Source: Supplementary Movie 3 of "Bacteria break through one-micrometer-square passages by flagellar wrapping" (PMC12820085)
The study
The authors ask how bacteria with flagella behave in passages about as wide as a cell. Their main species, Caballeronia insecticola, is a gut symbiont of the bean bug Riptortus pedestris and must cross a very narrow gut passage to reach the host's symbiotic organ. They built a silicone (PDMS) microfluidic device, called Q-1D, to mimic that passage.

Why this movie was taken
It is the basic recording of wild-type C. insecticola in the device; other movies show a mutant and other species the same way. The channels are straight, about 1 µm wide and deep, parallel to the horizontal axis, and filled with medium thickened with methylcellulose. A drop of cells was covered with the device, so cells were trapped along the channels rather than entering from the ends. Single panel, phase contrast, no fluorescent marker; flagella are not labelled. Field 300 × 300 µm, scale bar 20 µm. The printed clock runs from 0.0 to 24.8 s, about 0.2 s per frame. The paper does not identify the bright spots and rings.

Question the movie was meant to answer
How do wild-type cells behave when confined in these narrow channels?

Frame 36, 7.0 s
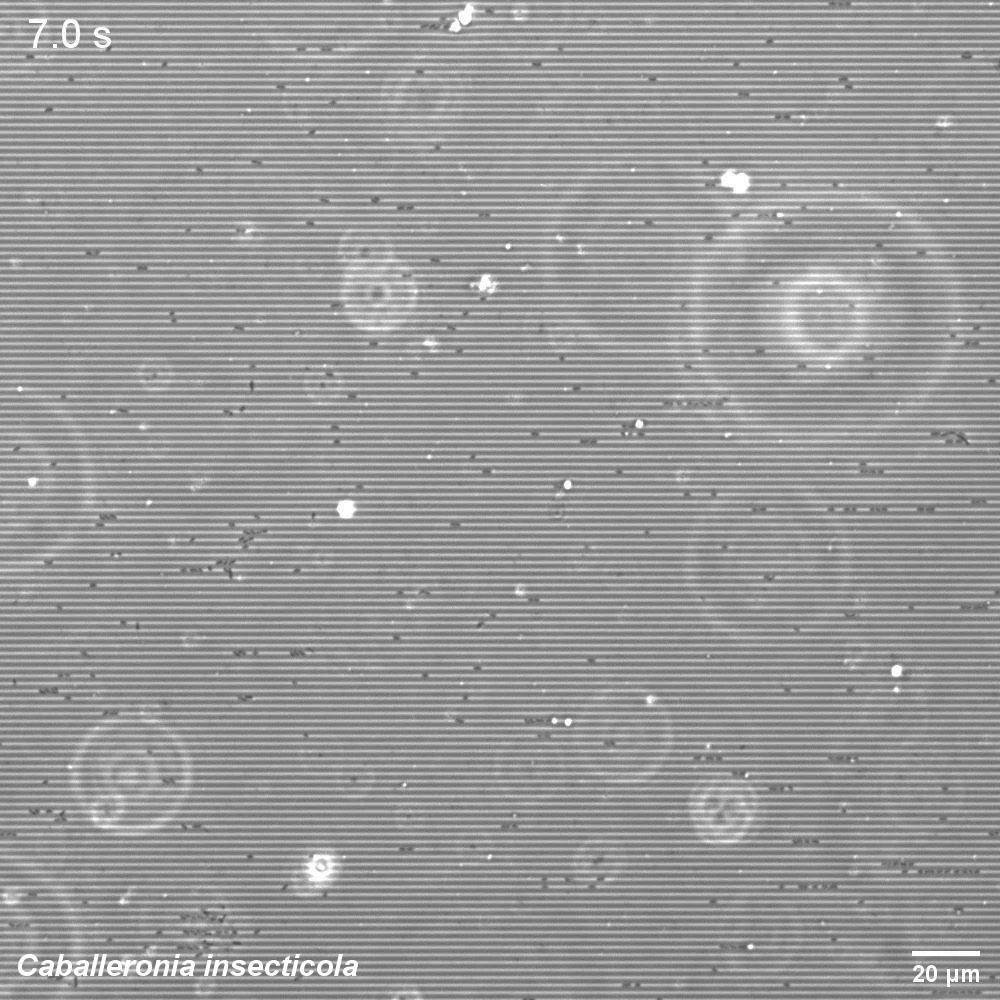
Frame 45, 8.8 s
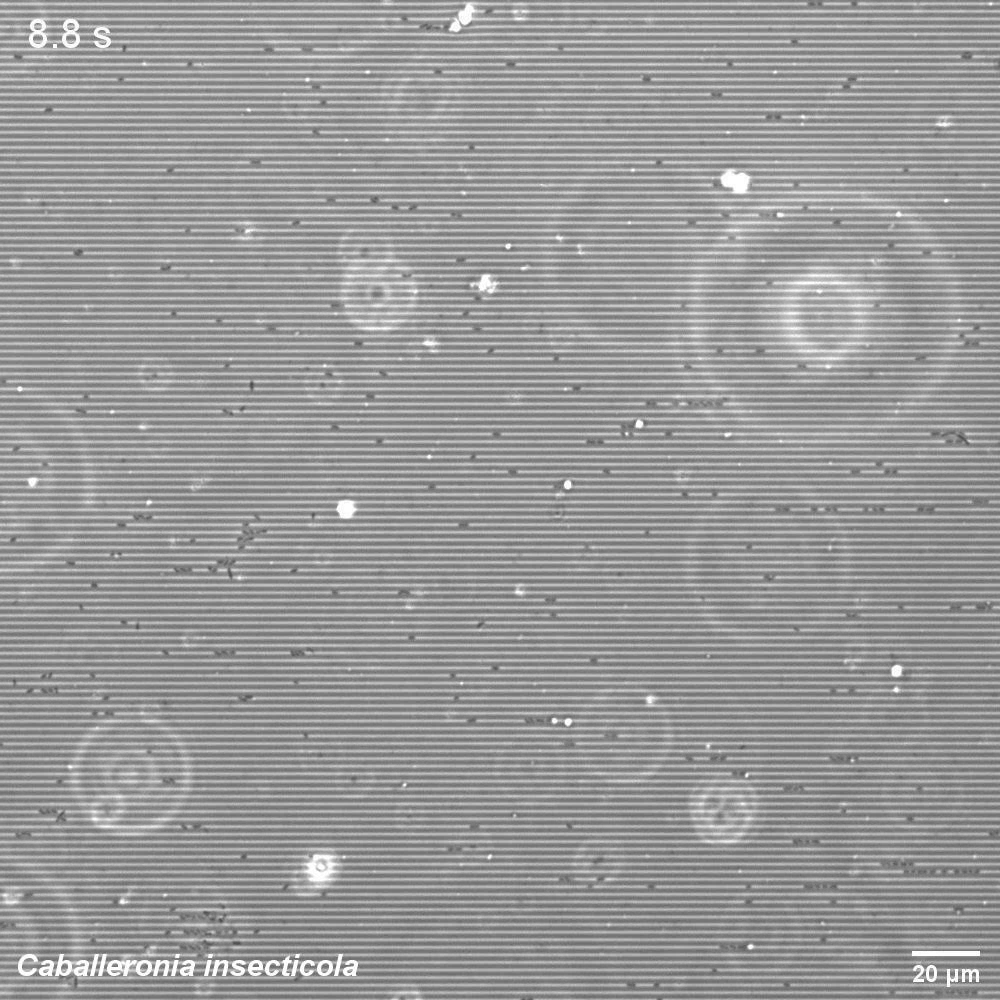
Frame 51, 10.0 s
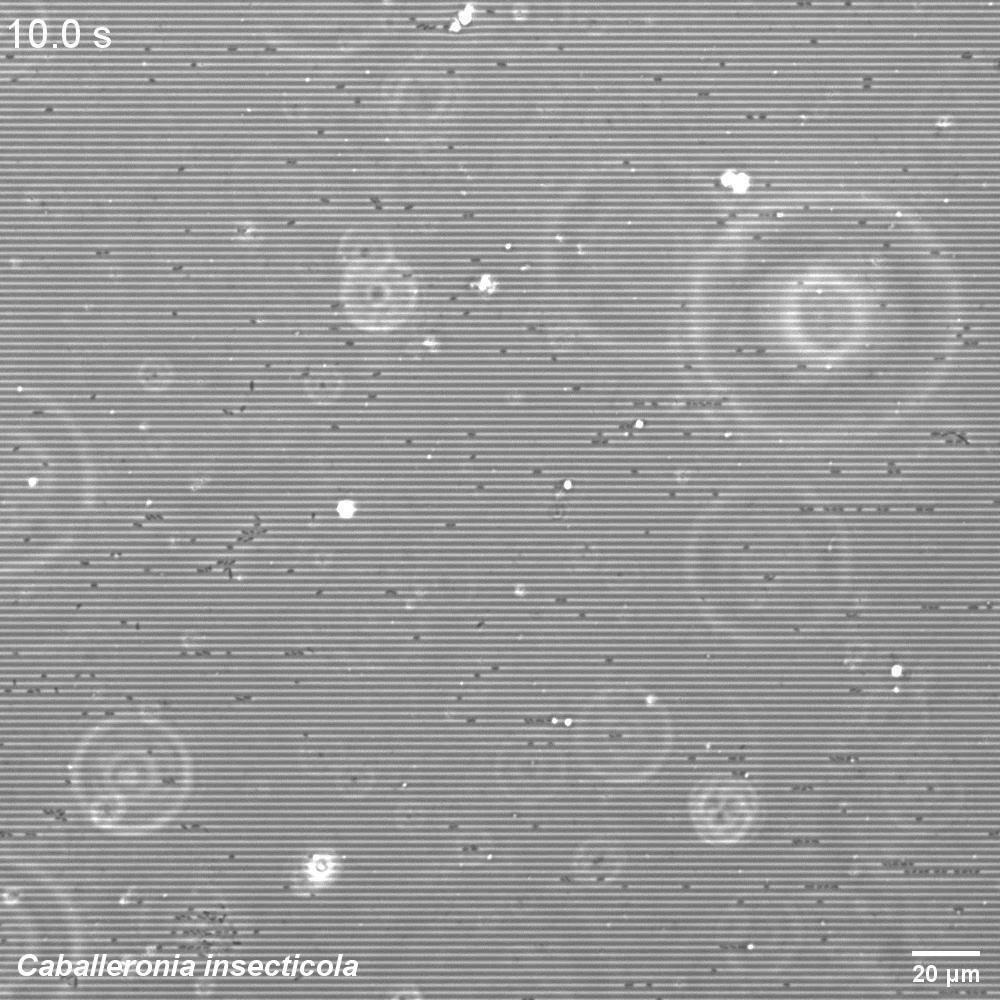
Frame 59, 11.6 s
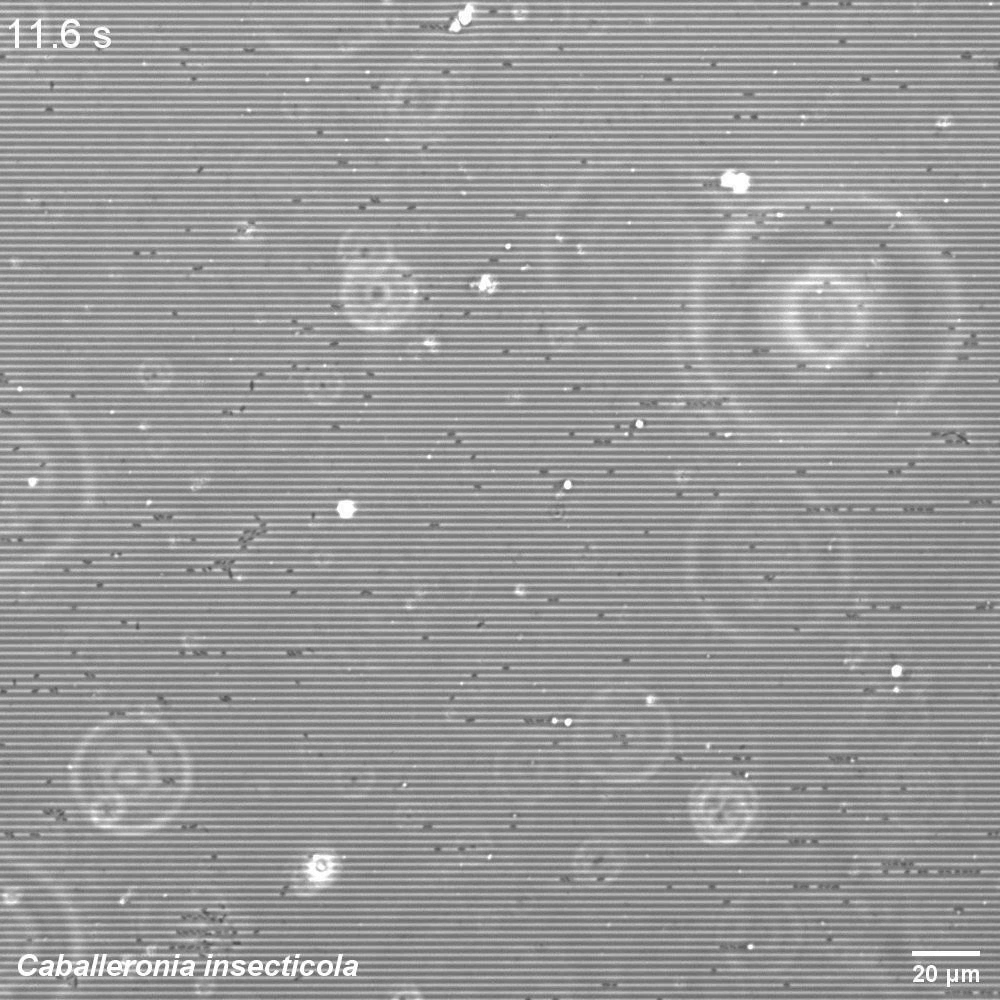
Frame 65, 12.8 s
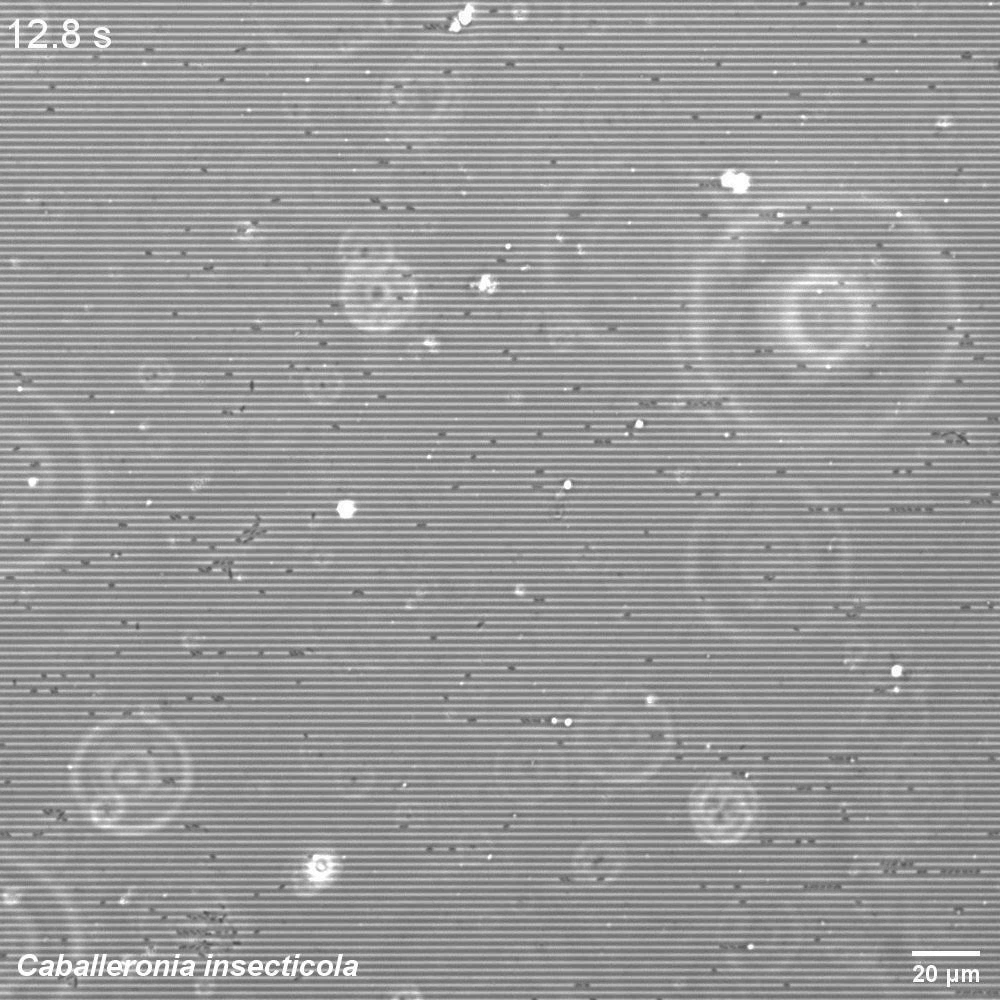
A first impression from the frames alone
One cell appears to swim back toward the obstacle faster than it swims away, on two trips. The noted positions give about 6 µm/s outward (3 to 14 µm from the body between 7.0 and 8.8 s) and about 9 µm/s inward (17 µm between 9.4 and 11.2 s). The second trip looks the same: 6 to 17 µm out between 22.2 and 24.0 s (about 6 µm/s), then 7 µm back in at most 0.8 s (about 9 µm/s). The rod can hardly turn round, so the two directions probably use different motor states, such as pushing versus pulling or wrapping. A direction-dependent speed could reveal flagellar mode without any label. Weak local flow or a channel of varying width could also cause it, and this is one cell measured coarsely.

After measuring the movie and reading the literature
Cell's faster return trips are probably chance
One bacterium really did swim back to an obstacle faster than it left on the two trips noted, but a trip in between went the other way, its top speeds were about equal in both directions, and 43 cells of the same movie show no steady fast and slow direction beyond chance.

A rod that cannot turn round in its channel must reverse by changing how its flagella work. The first reader saw one cell return to a bright obstacle faster than it left, twice, and took this as a possible label-free sign of two flagellar modes. Flagella are unlabelled in this movie, so the mode in any run cannot be tested here.

Only one channel matched the described positions. Tracked in every frame, the cell makes three trips. The two listed trips keep their sign: 7.5 µm/s out and 11.4 in, then 6.8 out and 8.8 in. The trip between them goes the other way, 7.3 out and 6.2 in. The fastest steps are alike both ways, about 9-12 µm/s; slow bouts lower the outward means, and an inward run has them too. Over seven runs the one-sided permutation p is 0.11.

I then tracked isolated rods in all channels. In 43 cells with at least two runs each way, the median difference between directions is 1.16-fold, against 1.13 when speeds are shuffled within cells. With pauses and slow steps kept, it is 1.31 against 1.25 in 58 cells. Neither exceeds chance. An effect of 1.4-fold in all cells would have been found every time, 1.2-fold half the time, and 1.4-fold in a third of cells 65% of the time. So a general large asymmetry is excluded; a small one, or one in a minority, is not. Static cells do not drift.

Some results point the other way. Median-based lag tests reach p about 0.01 at two of three filters, though mean-based ones do not and Salmonella gives a similar hint. Wild-type speed changes more across a reversal than within a run, 1.22 against 1.15-fold, while Salmonella shows no excess. Reversal may therefore reset speed without a fixed fast direction; that is inference.

The paper already reports wrapped swimming one way and unwrapped the other. In its labelled movie S12 the one cell looks about twice as fast when wrapped, by eye. I found no measured speed by direction in the passages and figures examined. In Pseudomonas putida mode-dependent speed is established in open fluid, with wrapped slower.

The idea is sensible, but this cell does not demonstrate it. What remains is a null result: 0 of 43 cells differ more than 2-fold in moving speed, though 4 of 58 do in net speed. Labelled tracking would settle whether modes alternate in these runs.

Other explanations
1. A real mode-dependent speed of about 1.2-fold in this cell (inward wrapped, outward unwrapped), about 20%. For: the paper shows wrapped one way and unwrapped the other (S12); by eye the S12 trailing edge moves about 1.7-2.2 µm/s wrapped and 1.0 unwrapped, one cell (inference; the automatic fit in a check failed); the across-reversal excess in a check. Against: overlapping top speeds, the opposite middle trip, no population asymmetry. Not testable without labels.

2. Flow or drift, about 2%. Against: 43 static cells drift 0.004 ± 0.017 µm/s; right and left means 6.55 and 6.24 µm/s; mean right/left log ratio at reversals 0.042 ± 0.023, slightly positive; per-cell signs 23 and 20. Image shift at most 0.2 px.

3. Varying channel width or a sticky patch, about 3% as the cause. Several slow steps lie 5-12 µm from the body in both directions, but the inward run 48-56 crosses there at 11-12 µm/s.

4. Coarse sampling: the first reader's 6 and 9 µm/s become 7.5 and 11.4, then 6.8 and 8.8, with the sign kept. It explains the values, not the sign.

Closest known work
Nearest opened: PMC12820085 (source): same cells and device, direction-dependent flagellar configuration and simulated speeds. Left over: measured speed by direction, where my result is null.

PMC5711944 (Hintsche 2017, opened): Pseudomonas putida in bulk fluid; wrapped 15.5, pushing 25.4, pulling 29.0 µm/s, so mode-dependent speed is established, wrapped slower; it also cites that only some reversals change speed. Differs: open fluid, labelled flagella, opposite order from the source paper's tight-tube model.

Search results only, not opened: PMC12205082, PMC13507449, PMC6158295.

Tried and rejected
Pooled-step test (p = 0.035): steps are correlated. 67-cell variance test: p = 0.037 or 0.63 depending on the speed measure. Odd/even lag test: median versions partly significant, mean versions never, also hinted in Salmonella. Fixed slow zone: crossed fast on another run. Automatic edge tracking in S12: residual about 1 µm, failed. ΔcheA as speed control: no runs; its uneven background also weakens detection. First claim that most cells swim within 1.2-fold both ways: fails on net run speed, 20 of 58, so narrowed. Salmonella net-speed median p = 0.041, mean-square p = 0.66.

